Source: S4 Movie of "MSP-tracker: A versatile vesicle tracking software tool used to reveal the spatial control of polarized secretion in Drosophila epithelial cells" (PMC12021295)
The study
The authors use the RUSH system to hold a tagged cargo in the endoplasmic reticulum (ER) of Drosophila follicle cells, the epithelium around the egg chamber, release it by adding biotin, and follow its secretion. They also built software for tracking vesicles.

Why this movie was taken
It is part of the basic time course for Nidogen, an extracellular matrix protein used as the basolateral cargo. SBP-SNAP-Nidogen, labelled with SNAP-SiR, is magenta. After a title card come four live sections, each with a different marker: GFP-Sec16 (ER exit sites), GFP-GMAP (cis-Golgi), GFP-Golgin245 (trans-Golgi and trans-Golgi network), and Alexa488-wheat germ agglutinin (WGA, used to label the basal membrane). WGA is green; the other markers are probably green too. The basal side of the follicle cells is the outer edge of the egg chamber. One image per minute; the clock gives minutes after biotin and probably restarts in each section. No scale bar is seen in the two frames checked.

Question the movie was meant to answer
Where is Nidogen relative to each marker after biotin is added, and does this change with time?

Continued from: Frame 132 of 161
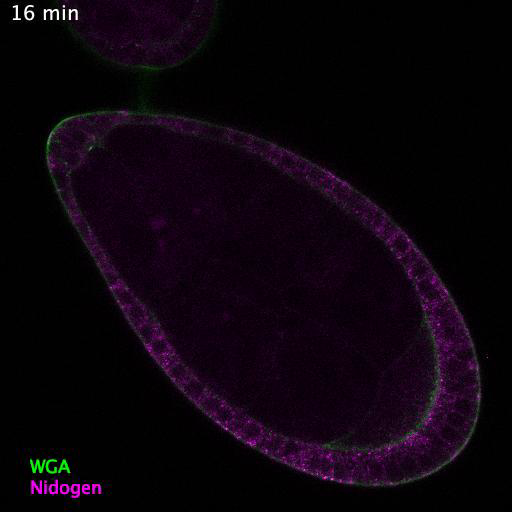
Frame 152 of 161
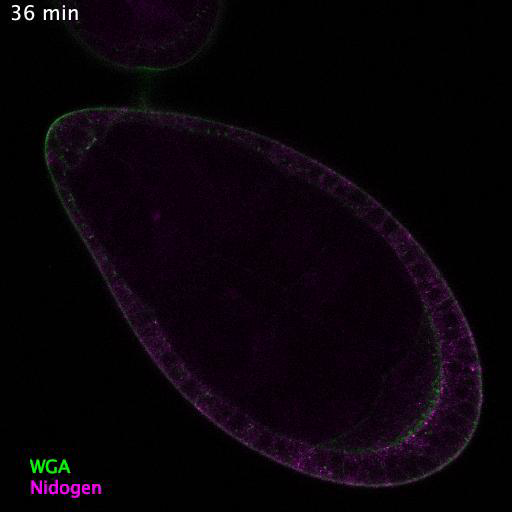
The basal surface holds its Nidogen while the signal inside the follicle cells fades, so the basal line spreads from the posterior to the flanks. From 16 to 36 minutes Nidogen on the outer WGA line dims only slightly and becomes nearly continuous along both flanks by about 28 minutes. The cytoplasm dims by roughly a quarter to two fifths, but the dim signal over the germline falls by about a quarter too. Bleaching therefore probably explains much of the internal loss, especially at the posterior, and the rest fits export. A line that stays steady while everything else dims suggests continued slow delivery or stable retention in the basement membrane; docked carriers can't be excluded at this resolution.

Faint Nidogen lines also run between some columnar cells, traceable from about 12 to 18 minutes and clearer as the haze fades, near faint WGA-labelled side borders. They could be lateral secretion, a route that Rab10 is known to promote in these cells (PMC10939200), or thin strips of cytoplasm between nuclei. Spots linger near the oocyte-facing side, most densely at the posterior, without forming a continuous line there, so apical secretion remains unsupported.

Along the oocyte boundary, WGA changes from a line into spots and small rings by 23 to 29 minutes. The oocyte is probably endocytosing WGA-bound glycoproteins, as expected of an oocyte taking up yolk. WGA spots in the anterior follicle cells may likewise be endocytic, so WGA no longer marks only surfaces.

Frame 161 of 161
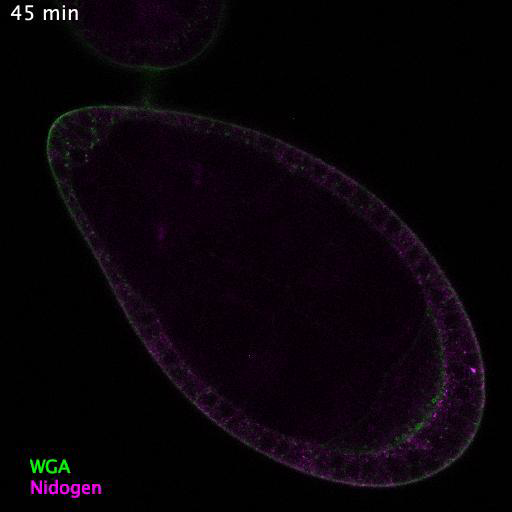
The follicle cells show little further net delivery: from 36 to 45 minutes Nidogen stays aligned with the outer WGA line, with no clear gain, while the remaining cytoplasmic signal dims only slightly. The dim germline signal falls by a similar fraction, so bleaching could account for that dimming and hide slow continued delivery. Persistence of the basal line fits Nidogen held in the basement membrane, where binding to laminin and collagen IV would retain it.

Small Nidogen spots still sit beside the oocyte-facing surface at the posterior, mostly separate from the oocyte's WGA rings. They are therefore probably inside the follicle cells, as late carriers, Golgi cargo or endolysosomes, rather than secreted apically and taken up by the oocyte. One spot near the posterior basal edge, in place since at least 17 minutes, brightens by about half by 37 minutes and stays put, more like an aggregate or endolysosome than a carrier.

WGA spots become more distinct in the anterior follicle cells and the oocyte's rings persist, supporting continued endocytosis. Across the sections, Nidogen's main location shifts from ER to Golgi to basal surface, with overlapping steps.

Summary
Follicle cells move Nidogen through many small, parallel ER exit site–Golgi units and deliver it mainly basally. Some Nidogen already sits in spots at 1 minute, probably through leakage; the study's five-minute Nidogen movie shows spots even at 0 minutes. Biotin then releases a wave. Nidogen at Sec16 is nearly level to about 8 minutes, peaks at 11–15 and is back to its starting level by 20. At GMAP it roughly doubles to a peak at 13–17 minutes. At Golgin245 it rises to a plateau at about 11–23 minutes. By 30 minutes Sec16 sites and GMAP units have lost about half of their peak cargo, but Golgin245 units only about a quarter. The ER haze dims slowly and is not emptied.

Golgin245-free spots and rods, probably post-Golgi carriers, become denser near the basal edge from about 19 minutes, most steeply at 22–28. Basal Nidogen appears at 11–14 minutes in the first two samples and forms a nearly continuous band by about 28 in the Golgin245 sample. On the WGA line it is nearly continuous at the posterior by 16 minutes and along the flanks by about 28, and persists to 45, consistent with retention in the basement membrane.

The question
The movie answers this partly. Nidogen's location clearly shifts with time: it peaks at Sec16 (frames 22–26), then GMAP (59–63), stays longest at Golgin245 (92–104), and declines at each, though some remains (41, 76, 111). It finally aligns with WGA at the outer edge (129–161). The overall ER-to-Golgi-to-basal order is well supported, and the order of unloading fits cis before trans.

The exact cis-to-trans timing is not resolved. GMAP and Golgin245 fill at overlapping times, early overlap could reflect leakage, compact stacks blur together, the tissue drifts, and separate samples are compared. Bleaching probably explains much of the late dimming in the WGA sample. WGA overlap also cannot fully separate secreted Nidogen from carriers docked beneath the membrane.

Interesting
1. Carriers, some rod-shaped, become more than twice as dense inside the basal edge between 17 and 28 minutes. Docking or fusion may be slower than arrival, or cargo may collect in the Rab10-positive tubular compartment known near the basal surface of these cells (PMC10939200). I'm moderately confident of the crowding, given drift, but not its cause. Faster imaging with a pH-sensitive cargo tag, with or without Rab10, Rab8 or exocyst loss, could test this.

2. Nidogen spots linger near the oocyte-facing surface to 45 minutes without a continuous apical line, while faint lines run between columnar cells. In posterior cells Nidogen was already richer apically at 1 minute, and the study's fast movie shows Nidogen vesicles moving both ways, so these spots may be late cargo rather than apical secretion. Losing Rab8 and Rab10 together is known to send basement-membrane protein apically, and Rab11 loss blocks that (PMC10939200). Rab10, Rab11 or Rab7 markers and antibody labelling of unpermeabilised tissue could distinguish these.

3. WGA lines the follicle cell–oocyte boundary from the first frames, then becomes spots and small rings by 23–29 minutes. The oocyte probably internalises labelled glycoproteins, perhaps after WGA passes between follicle cells. I'm fairly confident of uptake, less so of the route. Dextran tracing and blocking oocyte endocytosis (temperature-sensitive *shibire* or *yolkless* mutants) could test both.

